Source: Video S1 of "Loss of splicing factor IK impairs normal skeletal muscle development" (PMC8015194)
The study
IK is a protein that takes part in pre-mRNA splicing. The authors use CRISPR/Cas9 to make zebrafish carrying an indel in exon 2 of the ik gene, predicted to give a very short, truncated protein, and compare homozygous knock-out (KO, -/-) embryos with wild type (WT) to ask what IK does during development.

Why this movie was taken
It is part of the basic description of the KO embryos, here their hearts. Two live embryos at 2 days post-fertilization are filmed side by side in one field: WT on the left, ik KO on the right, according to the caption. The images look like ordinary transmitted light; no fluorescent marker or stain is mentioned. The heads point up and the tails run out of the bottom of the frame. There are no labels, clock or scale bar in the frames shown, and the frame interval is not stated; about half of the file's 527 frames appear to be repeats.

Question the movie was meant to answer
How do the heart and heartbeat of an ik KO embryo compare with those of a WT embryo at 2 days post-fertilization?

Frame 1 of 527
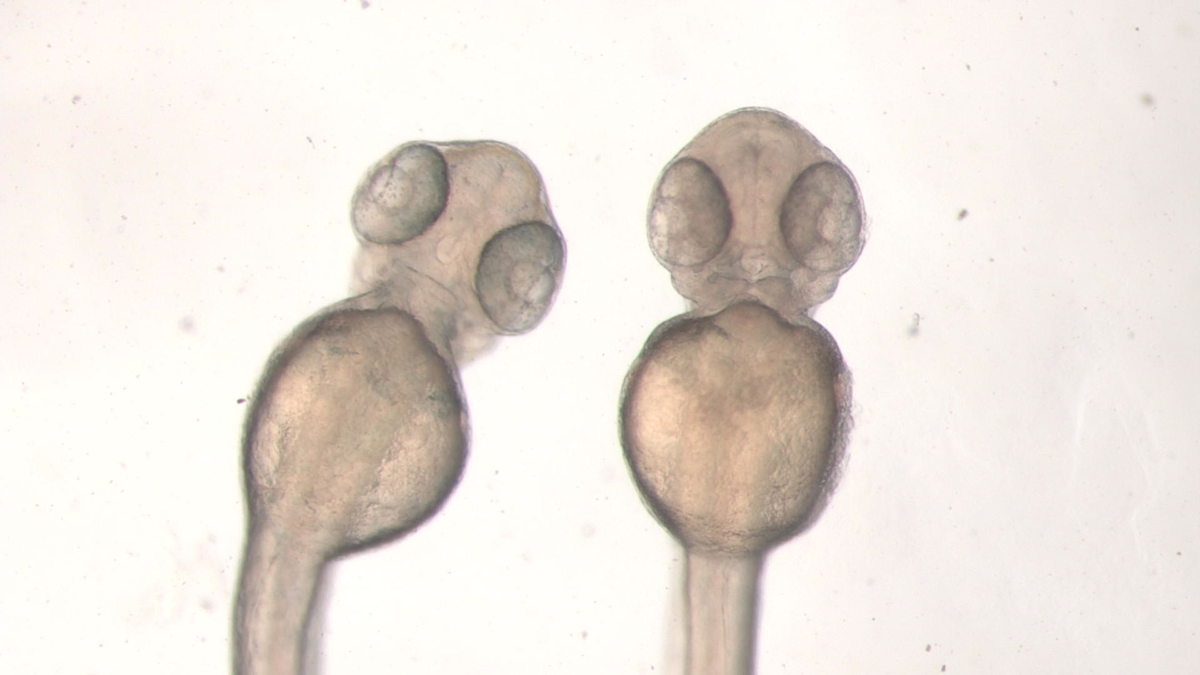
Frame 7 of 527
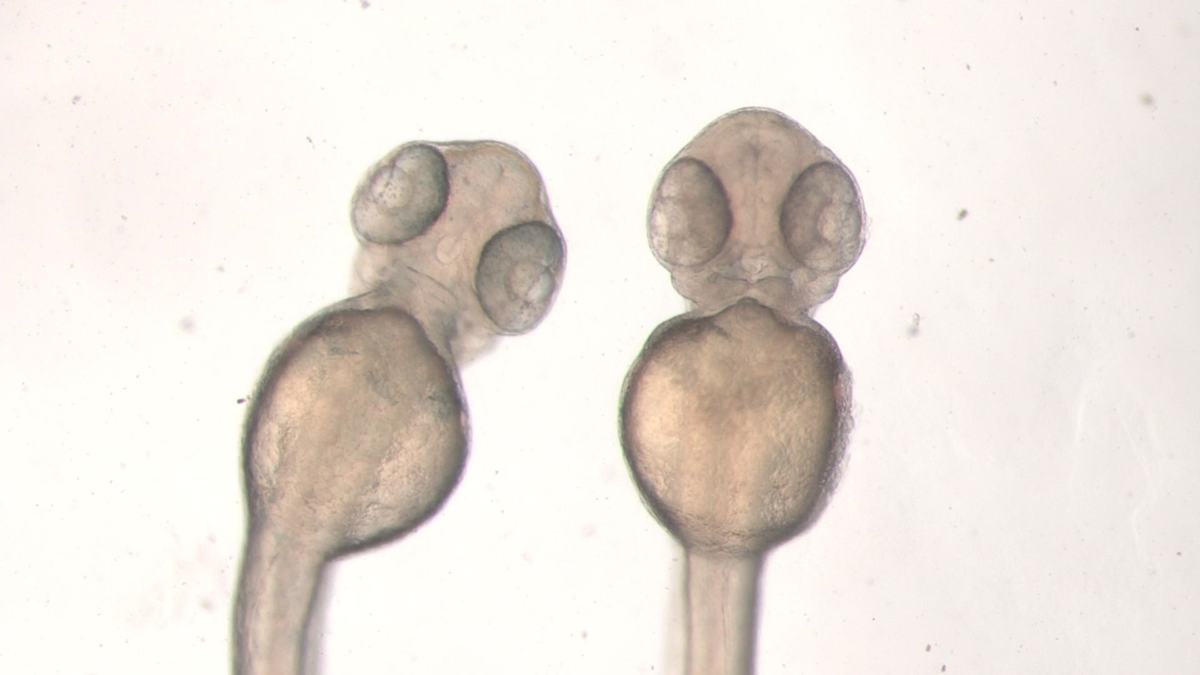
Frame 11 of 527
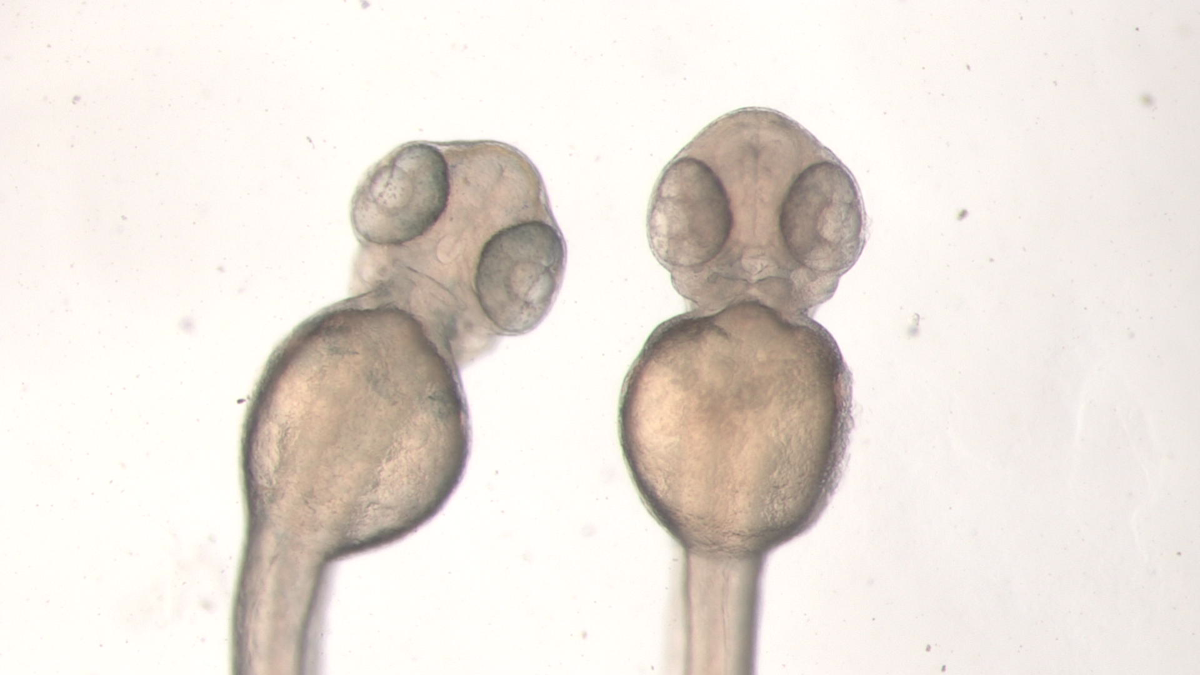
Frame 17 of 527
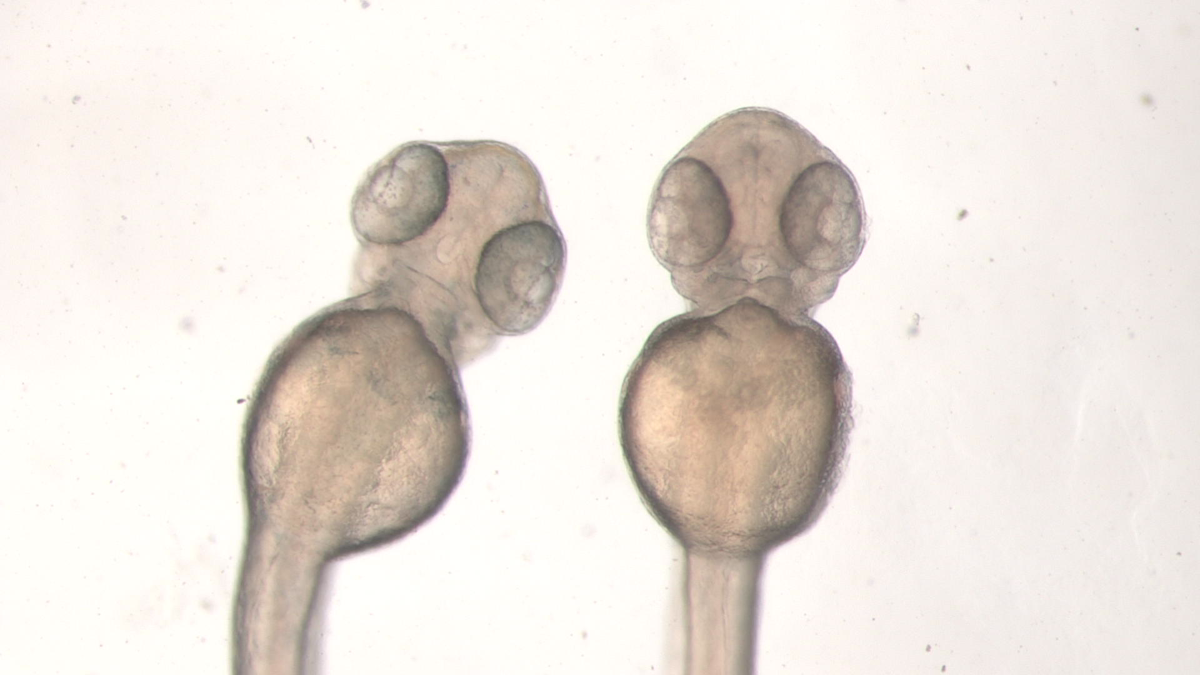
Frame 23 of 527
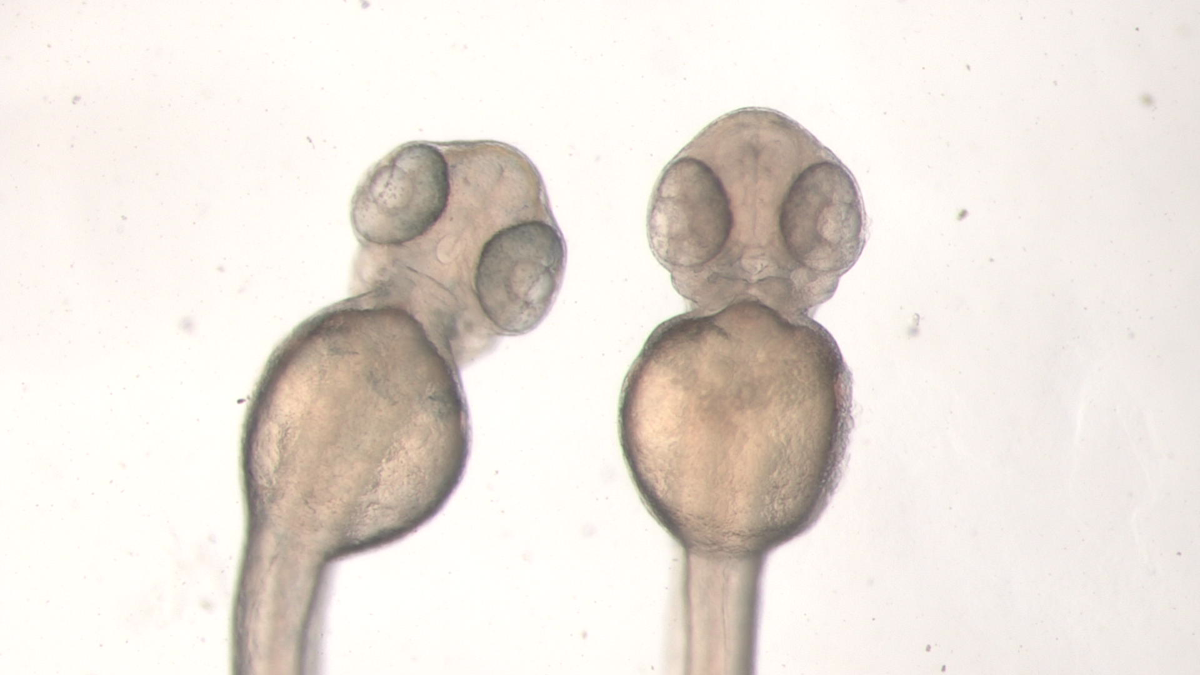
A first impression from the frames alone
The KO heart is slower than WT by a constant fraction and stays regular. Seen in frames, by the counts in the notes: WT beats about every 8.2 frames (64 beats) and KO about every 10.7 (49 beats), a ratio near 0.77, with no pause, dropped beat or drift. The kymograph over the KO heart shows evenly spaced bands throughout. The ratio does not depend on the unknown frame interval, and the embryos share a field and presumably a temperature. Inference: a stable offset fits a lower pacemaker set point or a developmentally younger heart better than conduction block or progressive failure. The background does not say that loss of a general splicing factor should slow rate while sparing rhythm.

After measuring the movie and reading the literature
Mutant fish heart already slow at two days
In the paper's own two-day movie, the one fish embryo captioned as lacking the splicing factor IK has a steady heartbeat about 23% slower than its one neighbour's, although the paper dates the slowing to day three.

What could not be tested comes first: there is one 2-dpf knock-out embryo, no wild-type pair for comparison, no staging measurement and no rescue. The claim below is about that embryo; its extension to the mutant is inference.

The first reader saw the ik knock-out heart beating slower than wild type by a fixed fraction, with a steady rhythm. The pixels confirm this. Each embryo carries one sharp rhythm located on its own heart: 8.19 frames per beat in wild type and 10.70 in the knock-out, about 64 and 49 beats in the file, a rate ratio of 0.765. Neither rhythm leaks into the other heart. The file probably loses source frames at regular steps, but correcting for this leaves the ratio unchanged, as it must when both hearts share every frame.

Intervals vary by 2.5% in wild type and 2.0% in the knock-out, without dropped beats or alternation, although 8-11 frames per beat would hide small irregularities. Both parts of the knock-out heart share one period and 0 of 123 heart blocks move mainly at twice that rate, so 2:1 block is excluded. 'No drift' is slightly too strong: the knock-out slows about 2% in the last quarter.

In the other movies, the 3-dpf knock-out runs at 0.82, also after a glitched start is cut. That is a smaller gap than at 2 dpf. The 48-hpf morphant reads 0.86, but may be aliased and my test did not settle it.

The paper reports the slowing, from 3 dpf: 24 against 31 beats in 15 s, ratio 0.774. It cites the 2-dpf movie for normal structure 'as well as a heartbeat until 2 dpf'. A gap of that size is already in the movie. The wording is loose, so this adjusts the onset of a known phenotype. Figs. 1 and 2 plot no heart rate. Slowed hearts are known in the spliceosome mutant sart1 at 3-4 dpf, and regular bradycardia with intact conduction in dlst.

On mechanism, block is excluded and failure during filming is unlikely. A merely younger heart is weaker than the reader thought: wild type is 106 bpm at 24 hpf, not different at 30, and 137 +/- 8 at 48 hpf, so this ratio needs roughly 18 h of lag, in a mutant described as normal at 1 dpf with a looped heart at 2 dpf. Delay may contribute. A lower pacemaker rate remains compatible but untested, and a generally sick embryo would look the same.

The deciding test is a blind count in genotyped, staged siblings from 30 hpf to 3 dpf at fixed temperature, with ik mRNA rescue.

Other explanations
1. Ordinary variation or a chosen pair: 0.15. For: one pair; unexplained day-to-day WT differences, 130 against 140-150 bpm. Against: size of the gap; same direction at 3 dpf.

2. Developmental delay as the whole cause: 0.12 (a contribution is more likely). For: published 106 bpm at 24 hpf (30 hpf not different) over 137 at 48 hpf is 0.77. Against: needs a lag of roughly 18 h, yet KO is described as like WT at 1 dpf with an S-looped heart at 2 dpf, and the right embryo's eyes and head are about as large as the left's by eye. The two views differ, so stage was not measured.

3. Swapped labels or a local temperature difference: 0.04. Tails are cut off, so identity rests on the caption.

4. Conduction block, progressive failure, or file artefact: 0.04 together. The ratio is not 1/2, no heart block has dominant double-rate motion, drift is 2% at most, and the ratio does not depend on the timebase. Sparse variable block is not seen in 48 beat marks.

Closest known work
PMC8015194 (source, opened by keyword; nearest): same mutant, slow heartbeat from 3 dpf at 0.774. Left as new: the gap is measurable in the one 2-dpf pair, with regular 1:1 rhythm.
PMC7690441 (opened by keyword): sart1 spliceosome mutant, reduced heartbeat and edema at 3-4 dpf, rescued by sart1 mRNA. Same kind; later, no rate in the passages found.
PMC4335124 (opened by keyword): dlst mutant, 81 against 143 bpm at 72 hpf with normal AV conduction and contractility. Same type of bradycardia; different gene, later onset.
PMC10612314 (opened by keyword): same ik line, normal D-loop, curved body, cysts and otolith defects at 2 dpf; no heart rate in the passages found.
PMC5669493 (opened by keyword): gper mutants, lower basal rate; WT variability at 48-50 hpf.
PMC13262856 (opened by keyword): staged WT rates.
Friedrichs et al. 2009 (source ref. 33, ik morphant contractile dysfunction): searched, not found, not read; it could already contain a 48-h morphant rate.

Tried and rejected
Lost frames as the cause (ratio unchanged). 2:1 block and alternans (not seen). Cross-talk: none in the main movie; in Video S2 the lower half carries a weak leak of the upper line, so heart-only regions were used. Aliasing in Video S3: the phase map was patchy; harmonic-phase skew failed its own calibration, since it differs between the unaliased hearts of S1 and S2; in the phase-folded control the motion seems to run from inflow towards the head, which favours no aliasing, but the morphant is unclear. Eye darkness as staging: the right embryo is slightly darker and views differ, so no sign of delay. 22.9-frame rhythm: illumination.

